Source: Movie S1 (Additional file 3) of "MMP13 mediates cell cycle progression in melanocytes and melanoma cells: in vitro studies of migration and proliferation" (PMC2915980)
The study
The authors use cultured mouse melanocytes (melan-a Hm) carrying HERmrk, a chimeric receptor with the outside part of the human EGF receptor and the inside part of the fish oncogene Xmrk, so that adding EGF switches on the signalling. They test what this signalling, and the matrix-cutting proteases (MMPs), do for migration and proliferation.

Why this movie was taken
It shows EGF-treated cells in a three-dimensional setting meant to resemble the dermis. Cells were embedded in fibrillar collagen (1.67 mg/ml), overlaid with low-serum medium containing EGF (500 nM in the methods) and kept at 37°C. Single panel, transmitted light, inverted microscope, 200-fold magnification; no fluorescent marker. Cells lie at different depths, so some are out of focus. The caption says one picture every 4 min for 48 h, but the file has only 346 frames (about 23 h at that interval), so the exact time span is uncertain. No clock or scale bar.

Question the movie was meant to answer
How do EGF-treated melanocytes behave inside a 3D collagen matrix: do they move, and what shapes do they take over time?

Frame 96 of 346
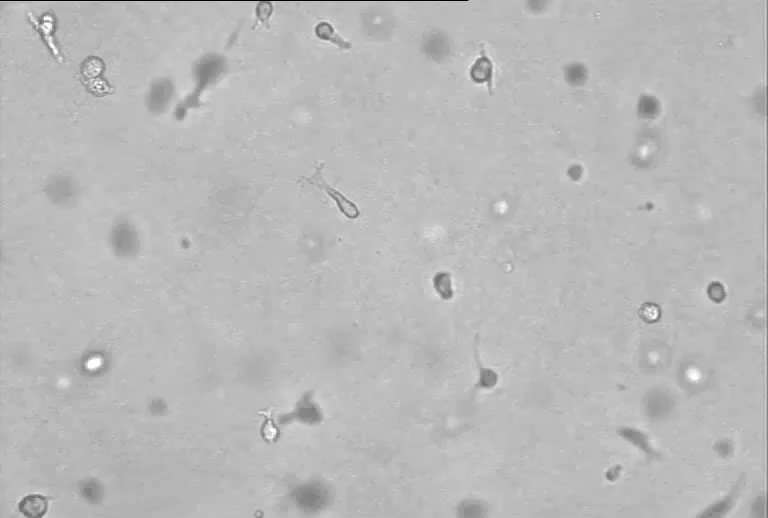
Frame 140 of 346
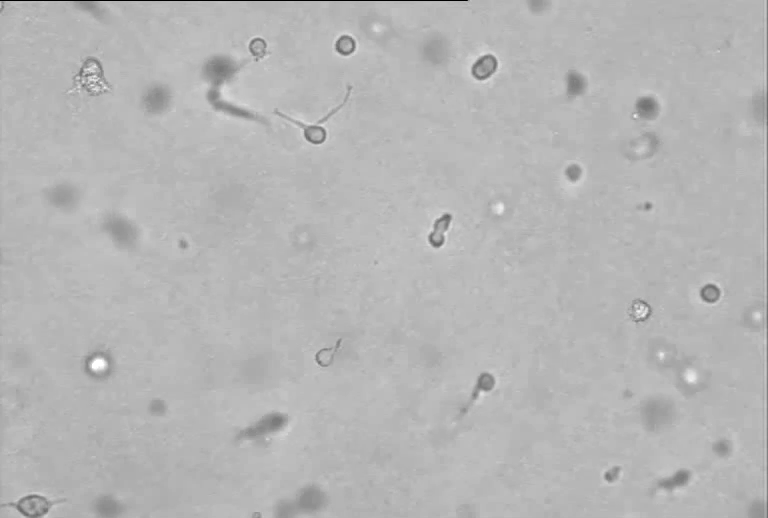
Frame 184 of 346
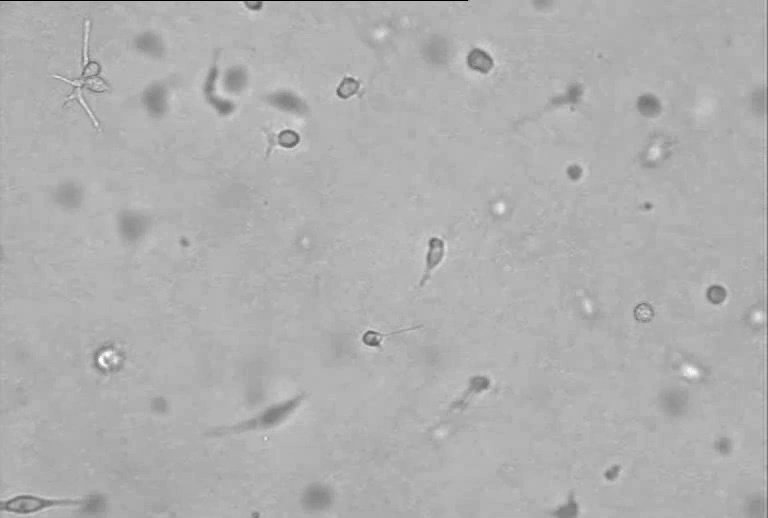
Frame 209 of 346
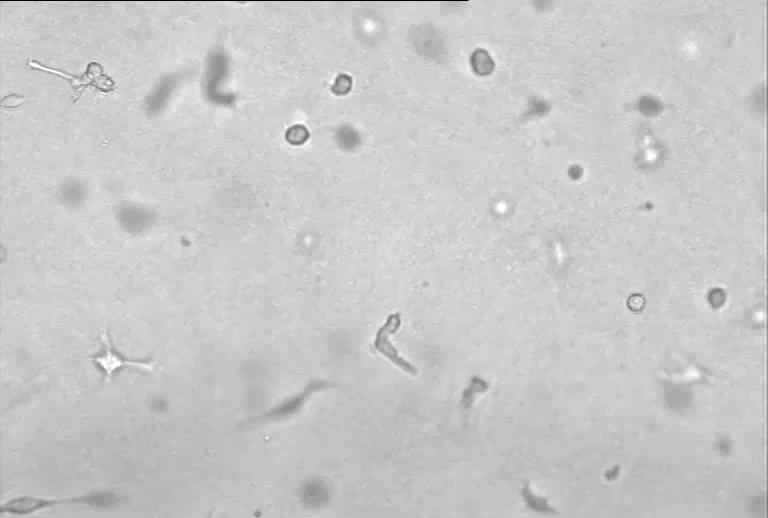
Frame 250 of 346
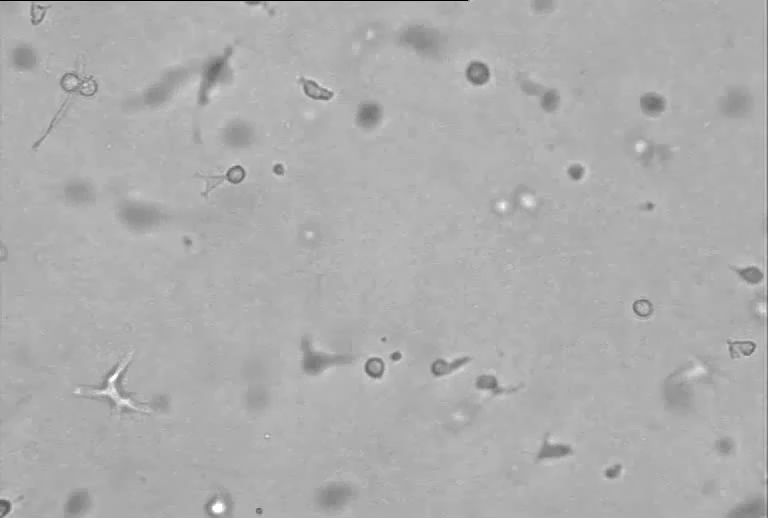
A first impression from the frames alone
A resting round cell seems to be towed toward the cell whose arm touches it. The round cell holds still from about frame 109 to 139. As the central cell's arm arrives (about 148-158), it shifts along the arm's axis while still round and without visible processes. It sprouts small processes only around 168, by when it has moved more than a cell width. The shift stops when the arm withdraws (178-184), and the cell perhaps slips back slightly by 198-209. The central body hardly moves, and during the same period it grows an opposite arm nearly in line, which could be the counter-anchor. The notes read this as the neighbour being woken. The order of events fits passive pulling at least as well, through cell-cell adhesion or through collagen fibrils gripped by the arm. Nearby out-of-plane cells keep their places, so the stage did not drift.

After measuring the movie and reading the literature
Round cell approaches touching arm; towing not shown
In a single event, a round melanocyte that had sat still moved about one cell width towards the tip of a neighbour's long arm as the tip came near, and then crawled on by itself after the arm let go; neither the arm's shaft nor the readable gel beside it visibly moved with the cell, so towing is not shown, though pulling right at the tip cannot be excluded.

The question is whether one melanocyte drags another by its arm. What cannot be tested comes first: nothing here shows who supplies the force during frames 144-160. That would need a membrane label, depth, fibril imaging or cutting the arm.

What is seen is one event. A round cell about 20 px wide holds still over frames 109-143, then moves about one diameter straight toward the approaching arm tip by frame 164, still round. Static objects rule out drift.

The order differs from the first reader's. Motion starts at 144-145, with the arm still advancing and a visible gap; a continuous link shows at 151-154. A faint signal at 145 could be hidden contact. The cell's own process appears at 160-163. The arm lets go at about 169-171, and the cell then squeezes on by another 12-14 px, with no recoil.

Three measurements speak against towing. Beads on the arm stay put over 147-152 and its bend over 141-165. Gel to the right of the cell moves at most about 0.7 px in y while the cell moves 7-19 px, and the method recovers an injected 2 px shift. And two other encounters show no tow (0 of 2).

Others speak for it. Onset and direction match the tip. No leading process is resolved for about 16 frames. At 152-157 the cell jumps, a link is continuous, a bead shifts about 5 px and back, and the arm's end retreats. The left-hand gel is unreadable, and some right-hand values are at the noise limit. Natural gel strain was not found as a control.

Round cells here can move this far without an arm: 5 other sharp tracks of 19 exceed 10 px in 11 frames. But 4 of these 5 show a process or tail, and only 1 moves with neither process nor arm, by 12.0 px against 15.5 px here. The event is in the high tail, second of 19.

The paper describes rounded, squeezing migration from this movie, not this pair. Pulling between tumour aggregates in 3D is known, as is dragging followed by migration for macrophages.

My reading: self-driven amoeboid movement, perhaps prompted or guided by the arm (about 60%, inferred). Reeling-in confined to the tip is the live rival (about 25%). The claim covers this pair of cells only.

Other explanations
1. The arm tip reels the neighbour in through processes too thin to resolve, the shaft being anchored in the gel (about 25%; raised after re-reading the coupled step and tip retreat at 152-157). For: timing, direction, round shape, no resolved leading process. Against: shaft static, tip still advancing at onset, no recoil on release.

2. Fibril-borne towing (about 7%). Against: gel beside the cell still to about 0.7 px in y. Limits: only the right side is readable (left patches near the cell, r below 0.6). Some right-side values reach 0.7 px in the pulling direction and 1.1 px in x, against a 90th percentile scatter in far patches of 0.7-1.1 px in y, so sub-pixel strain is not excluded. The positive control is an injected shift; a search for natural strain gave only scattered hits.

3. Nearness or contact wakes the neighbour, which then migrates. This is one version of the best explanation; one event cannot separate it from coincidence.

4. The arm passes at another depth (about 5%). Both are similarly sharp, but there is no z data.

5. Drift, focus or splice artefact (under 3%). Static objects hold; the only near-duplicate consecutive pair is frames 8-9.

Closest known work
Nearest for what I keep: PMC2915980 (opened). Same movie; rounded, squeezing amoeboid migration, as in the neighbour's later movement. Arm contact is not treated.

Nearest for the towing idea: PMC5338862 (opened by passage). Melanoma in Matrigel: one cell extends a filopodium and migrates along its path; facilitator cells contract and draw a small aggregate to a larger one, in one case moving before the cable forms. Differs: aggregates, Matrigel, hours to days, lasting fusion; normal melanocytes did not coalesce.

PMC4366230 (opened by passage): breast tumour lines; facilitator and probe cells contact and contract, pulling an aggregate. Differs: aggregates, maintained link.

PMC6478854 (opened by passage): macrophages on collagen are first dragged passively, then migrate actively toward a contracting fibroblast. Differs: cell types and clear gel displacement.

PMC10605924 (opened by passage): long protrusions pull collagen inward and the cell's own body, not a neighbour.

LEFT AS NEW: only a suggestion that one arm tip and one round single neighbour interact in collagen; nothing demonstrated.

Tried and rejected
A coarse displacement map was dominated by cells and halos and its replacement crashed; redone with sub-pixel template matching and an injected-shift control. A first texture-versus-drift check had outliers in y and was redone. The search for natural gel strain gave scattered 2-3 px hits without a clear case and is not evidence. The first population ranking included the neighbour itself and its later track (28 and 86) among 7 of 19 tracks over 10 px; corrected to 5 other tracks, each then viewed. That check weakened the comparison: only 1 of the 5 moves without a visible process or tail. Reading the 94 to 88 px return as recoil was rejected: too late, with sideways wander and active processes.

